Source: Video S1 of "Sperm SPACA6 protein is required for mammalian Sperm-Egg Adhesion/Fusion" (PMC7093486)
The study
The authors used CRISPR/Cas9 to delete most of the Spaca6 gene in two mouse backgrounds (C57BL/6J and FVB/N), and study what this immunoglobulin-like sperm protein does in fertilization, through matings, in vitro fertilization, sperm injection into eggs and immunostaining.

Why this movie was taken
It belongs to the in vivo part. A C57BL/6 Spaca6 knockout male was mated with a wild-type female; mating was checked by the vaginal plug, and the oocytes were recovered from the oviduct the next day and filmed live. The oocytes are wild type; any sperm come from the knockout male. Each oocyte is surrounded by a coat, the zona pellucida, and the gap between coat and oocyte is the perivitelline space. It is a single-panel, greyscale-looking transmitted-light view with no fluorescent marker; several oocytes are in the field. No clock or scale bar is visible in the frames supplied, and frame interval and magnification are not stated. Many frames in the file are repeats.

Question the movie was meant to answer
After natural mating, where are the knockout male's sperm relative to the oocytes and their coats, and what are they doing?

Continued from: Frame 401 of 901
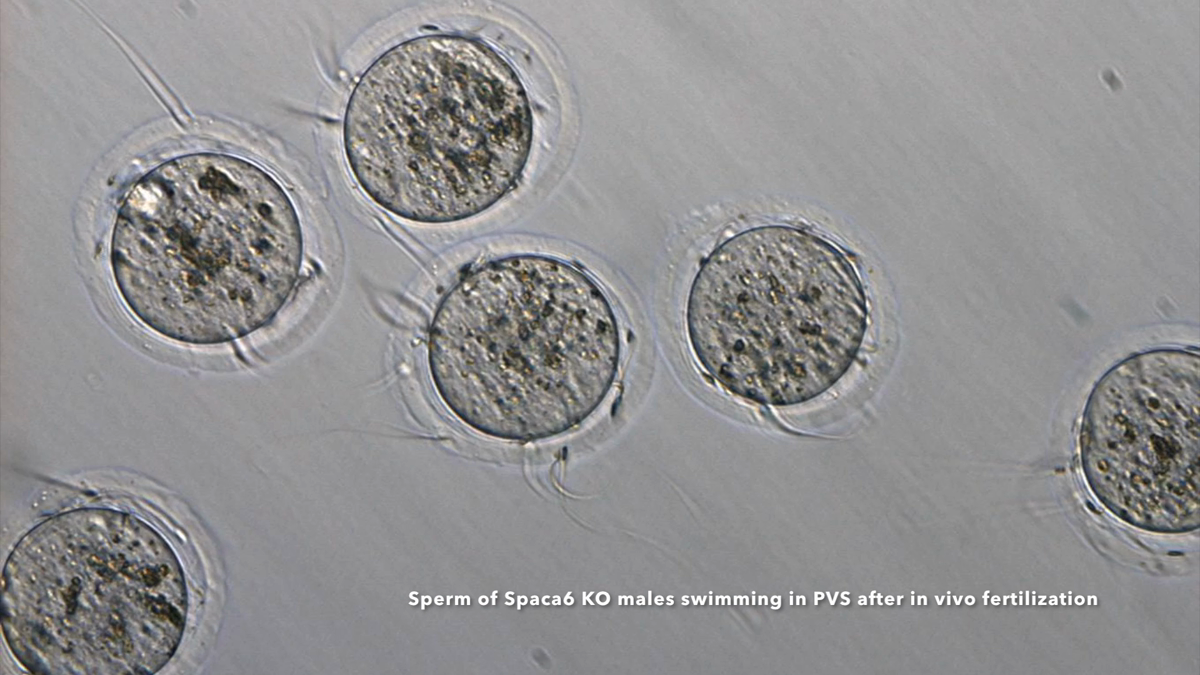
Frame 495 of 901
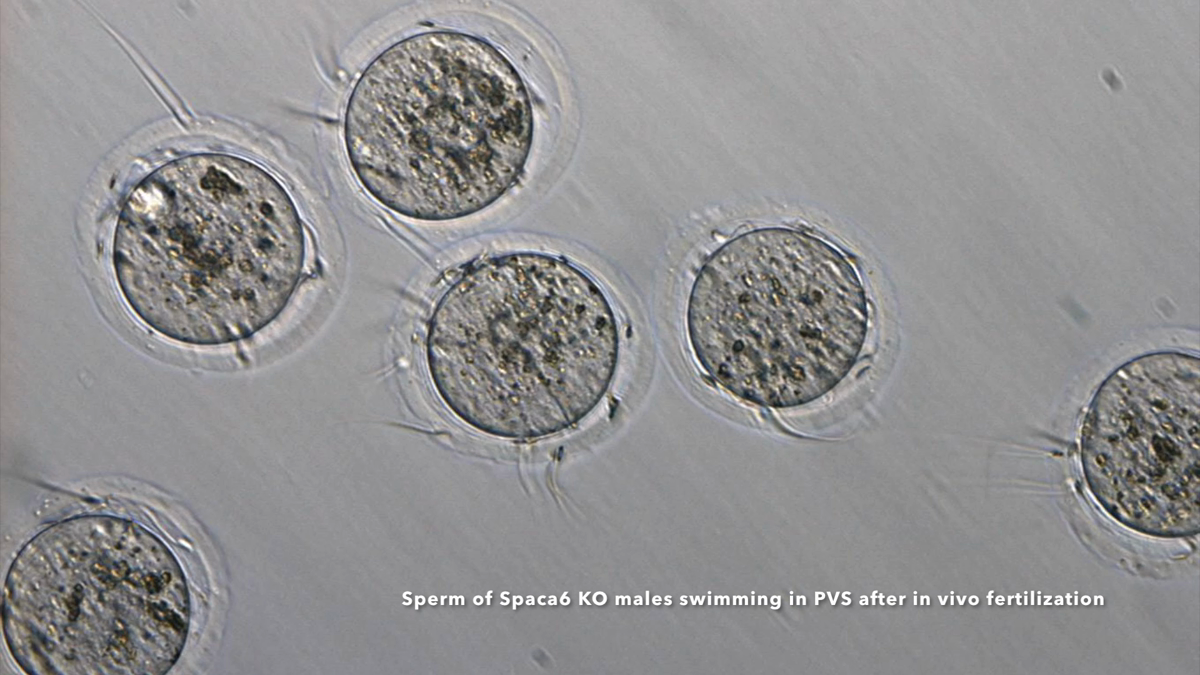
Several knockout sperm now seem to be moving in the same part of the central oocyte's perivitelline space, so getting through the zona has still not ended in a settled, fused sperm. On the lateral side, a slender dark body appears along the egg surface, gives way to a bright sliver, then partly returns. At the upper margin, short dark bodies lengthen, separate and regroup between egg and coat. This weakens my earlier reading of one steady head with a moving tail: more than one sperm probably rocks or slides there. Beside the oocyte to the right, two sperm now share the gap, one hooked and one slender, both changing posture.

Such crowding fits an egg that has not raised its block to extra sperm. In other work, IZUMO1-deficient sperm, which also fail to fuse, accumulate similarly (PMC7261011). Crowding alone is not proof, because about 16% of eggs fertilized in normal matings also held two or three sperm (PMC12894720).

Outside, the tails beneath the central oocyte uncurl into short strands, and the rightmost oocyte's flagella re-form a spread fan, their bases still anchored. At the leftmost oocyte the single remaining head stays put beside its arching tail, while the blurred body continues around the egg. No oocyte divides.

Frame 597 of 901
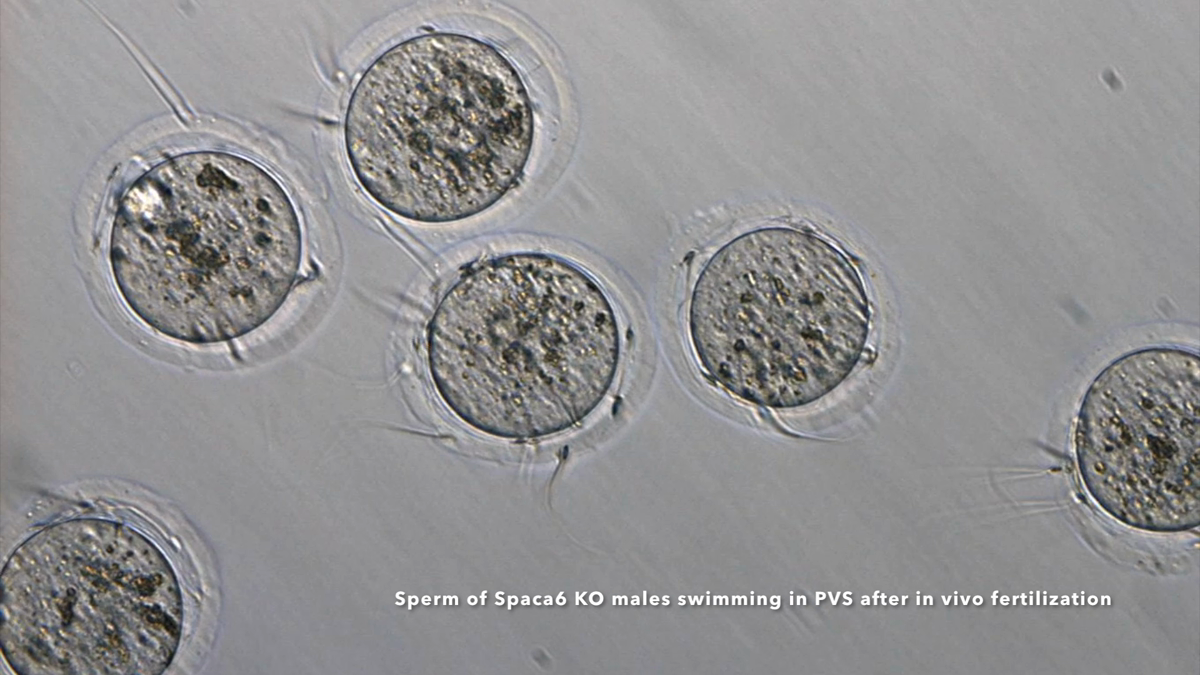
Knockout sperm remain mobile inside more than one coat, with the clearest change now at the oocyte to the right of the central one. A small dark body, probably a sperm head, appears early in the interval at its upper side facing the central oocyte, and stays near there with a tail that bends and straightens beside the egg. On the opposite, lower side, two sperm fold into hooks and straighten again, and a compact body lies beside the egg at the end. I cannot tell whether the new head travelled there or several have moved locally.

Beside the leftmost oocyte's remaining head, a thin arch along the egg disappears, returns and fades again while the head holds its place. It is probably a flexing tail, which would suit a held, unfused sperm. The blurred dark body keeps moving in one direction around this egg and now overlaps its lower margin. With the egg's granules almost still, it is probably a sperm sliding over the surface rather than part of the cytoplasm.

Beneath the central oocyte, the tails sweep long, shorten, loop and finally extend, still anchored by a dark, probable head at the zona's outer edge. Not all sperm have therefore crossed the coat. No oocyte divides.

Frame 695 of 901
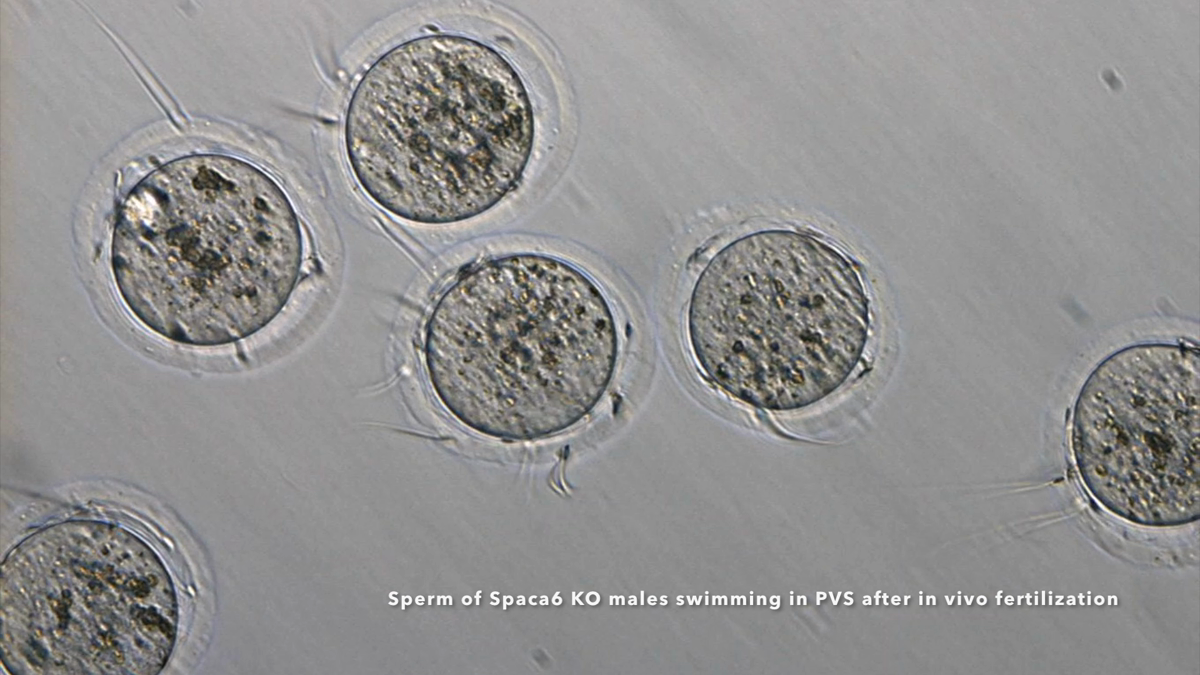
The knockout sperm keep beating at the same sites, and their continued activity the day after mating shows that loss of SPACA6 has not quickly exhausted or killed them. Beneath the central oocyte, one long flagellum shortens, then several strands spread out, and finally two tails curl side by side into matching hooks. At least two sperm are therefore held close together at the zona; their similar bends could come from shared fluid forces or simply from coinciding phases of the beat.

Beside the leftmost oocyte, the thin arch rises from the fixed head, flattens away and returns along the egg, strengthening its reading as a flexing tail on a held, unfused sperm. Along the same egg's lower margin, the dark body moves on steadily by another 20 degrees or so, far more than the egg itself turns, as expected for a sperm sliding in the perivitelline space. At the oocyte right of centre, the probable head facing the central egg pales, and the compact body on the opposite side becomes more elongated, consistent with sperm tilting there.

The rightmost oocyte's flagella curl into a broad loop, then straighten. No oocyte divides.

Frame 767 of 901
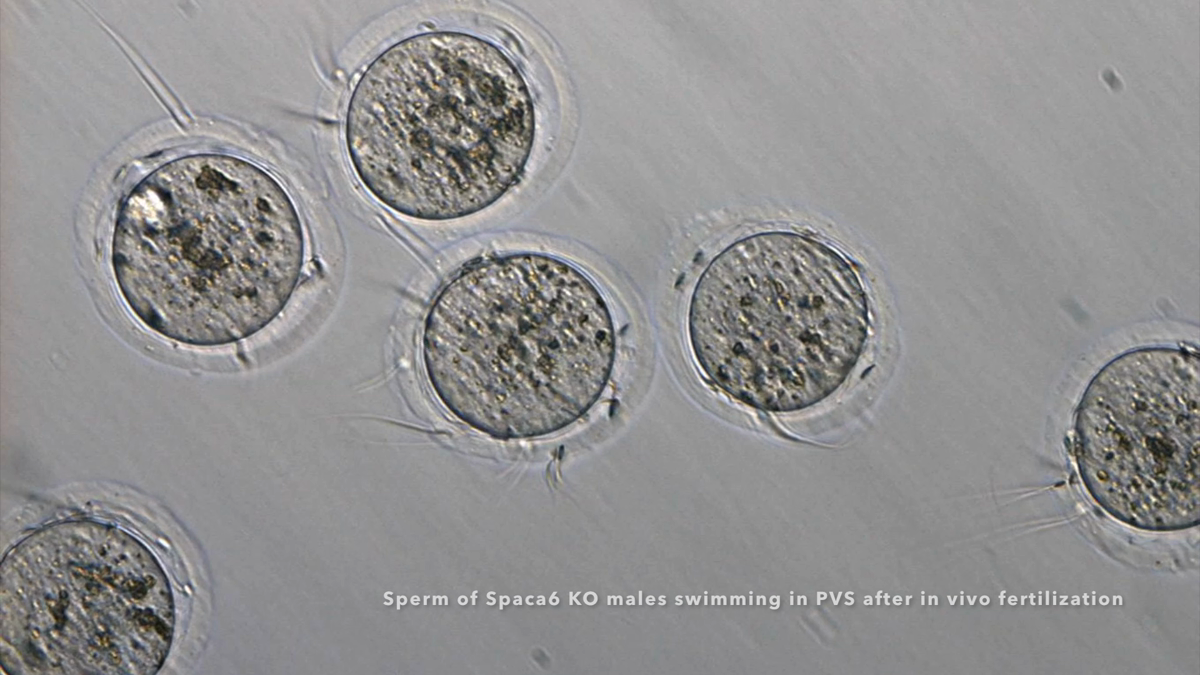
The knockout sperm stay motile and held at the coats, and the oocyte to the right of the central one now shows more than one probable head at the same time. Two short dark bodies mark its side facing the central egg, where one had paled before, and a sharper, slender body lies in the perivitelline space opposite. They probably tilted or came into focus rather than newly arriving, and those nearest the coat could still be within the zona. Several sperm at one egg again fits a missing block to extra sperm, though it does not prove it.

In the leftmost oocyte's perivitelline space, a slender dark body at the upper margin sharpens and then softens, probably another sperm tilting, while the fixed head keeps its place. The dark body on the lower margin slides on around the egg. The central egg itself seems to turn several degrees inside its nearly still coat, which beating sperm could cause; sperm bound to the zona rotate whole eggs in other work (PMC5335560).

Beneath the central oocyte, the hooked tails straighten, curl and separate again. Its lateral flagella swing across a wide angle from fixed bases, and the rightmost oocyte's flagella loop, then fan out. Bending therefore continues without visible entry, and no oocyte divides.

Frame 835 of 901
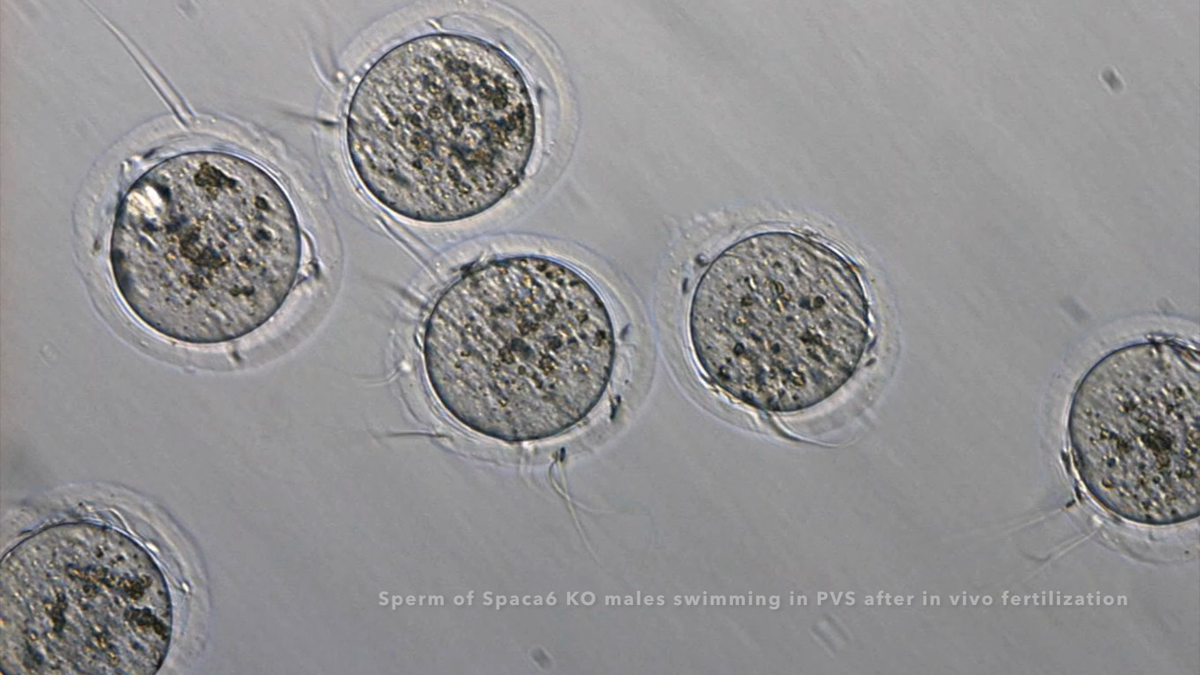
The knockout sperm end this interval as they began it, beating against the coats with no visible entry into an egg. Beneath the central oocyte, short, splayed tails lengthen, draw in, curl and finally extend as long, thin strands, while the probable head at their base holds its place at the zona. The flagella on its lateral side also change curvature and length from fixed bases, so dynein-driven bending continues.

At the oocyte right of centre, the slender body in the perivitelline space becomes shorter and lies closer to the egg, consistent with a sperm tilting or shifting there. The bodies facing the central oocyte remain in the same area, one now more compact.

At the leftmost oocyte, the fixed head stays put. The dark body travels farther along the lower margin, then stretches, pales and merges with a darker spot on the egg's edge. It has gone about a third of the way round the egg since it parted from the paired heads, so it was probably a sperm sliding freely between egg and coat. Such a sperm is neither firmly bound nor fused. Together, these patterns favour a block after zona penetration, at adhesion or fusion, but this view cannot separate those steps. No oocyte divides.

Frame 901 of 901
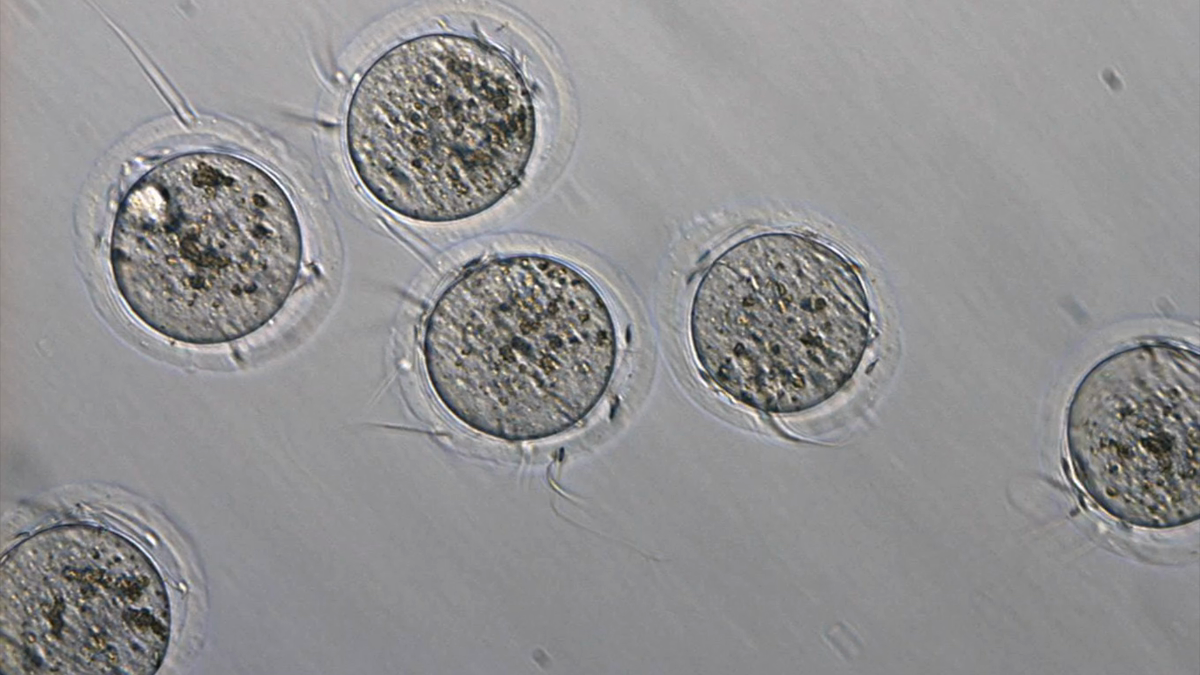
The knockout sperm are still motile inside the coats at the end of the movie, now most visibly at the uppermost oocyte. In its wide perivitelline space, a dark body with a tail curving along the egg shows at the start of this interval. The body stays close to one place while slender strands around it come into view, change angle and end as several short, dark segments. At least one sperm is probably flexing or turning there about a loosely held head, free enough to make completed fusion unlikely.

Beside the leftmost oocyte, the thin arch rises and flattens while the single head stays put, again like a tail moving on a held sperm. Beneath the central oocyte, the tails shorten and splay, then re-extend in a long curve from the same anchor; the rightmost oocyte's flagella end in a loop.

Across the movie, sperm lacking SPACA6 reach eggs, cross at least some zonae and keep beating, yet no incorporation or division is visible. This favours failed adhesion or fusion. In other work, Spaca6-knockout sperm bind zona-free eggs normally but rarely fuse (PMC7261011), which points to fusion. Showing that here, or excluding fusion by an unseen sperm, would need a binding assay and DNA or membrane labels.

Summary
Normally, a mouse sperm crosses the zona pellucida, binds and fuses with the oocyte membrane, and the activated egg then blocks extra sperm. Here SPACA6-deficient sperm reached wild-type eggs, but no sperm was seen entering one. Frame numbers are the only times available.

At frame 1, tails projected from several zonae, and probable heads lay in the perivitelline space. By frame 41, flagella were beating from anchored bases, so their dynein motors worked without SPACA6. Cycles of curling and extension beneath the central oocyte (frames 57–901) brought no visible advance.

Inside the coats, some sperm were held and others moved. Strands flexed along the central oocyte (frame 287), several probable heads shifted there (frame 495), and sperm right of centre folded, straightened and shifted along the gap (frames 1–61, 250–835). Beside the leftmost of the upper oocytes, one head stayed fixed while its tail arched. A blurred dark body, probably a sperm, slid about a third of the way round that egg (frames 175–835). Focus shifted mainly between frames 45 and 175, so later changes are mostly real movement, though sperm still tilt through the focal plane. Every oocyte stayed single and rounded, and no clear pronuclei could be made out. Failed adhesion or fusion is the likeliest explanation.

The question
The movie answers the question clearly for location and motility, but only partly for the failed step. After natural mating, knockout sperm lie both at the zonae and within the perivitelline space of several oocytes. Frames 1, 287 and 597 show probable heads between coat and egg, and frames 143, 287, 597 and 901 show changing tails at the coats. Movement inside the coats is best supported by the folding sperm right of centre, the strands at the central oocyte, and the body travelling round the leftmost one. Most sperm flex, tilt or shift locally; the travelling body is the one case of sustained movement around an egg, and it is too blurred to be certain it is a sperm.

Persistent movement argues against fusion of those sperm. The movie alone cannot separate adhesion from fusion, exclude an unseen fused sperm, or, without a wild-type control, show the defect's specificity. The study's zona-free movie shows knockout sperm adhering to eggs, with polar bodies seen only where wild-type sperm were used. Another group found normal binding but rare fusion for Spaca6-knockout sperm (PMC7261011). Both point to fusion.

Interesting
1. Several sperm share small patches of zona beneath the central oocyte and at the rightmost one (frames 1, 105, 287, 597). This could mean local weakness, a shared entry path or chance clustering. I am confident of the clustering, not its cause. Mapping attachment sites in three dimensions, with wild-type controls and zona staining, would test it.

2. Neighbouring sperm differ in motility: the straight tail above the leftmost of the upper oocytes and the curved tail under the oocyte right of centre keep their shape from frame 1 to 901 while others beat. They could be dead, exhausted or trapped. I am confident of the difference, but its cause is open. Viability, ATP and calcium probes would help, as would comparison with wild-type sperm.

3. The egg right of centre turned about 9 degrees inside its nearly still coat between frames 199 and 901. Sperm beating in the gap could push it, but settling or drift could too. I am fairly confident of the turn, not of its cause. Comparing eggs with and without sperm in the gap would test it.

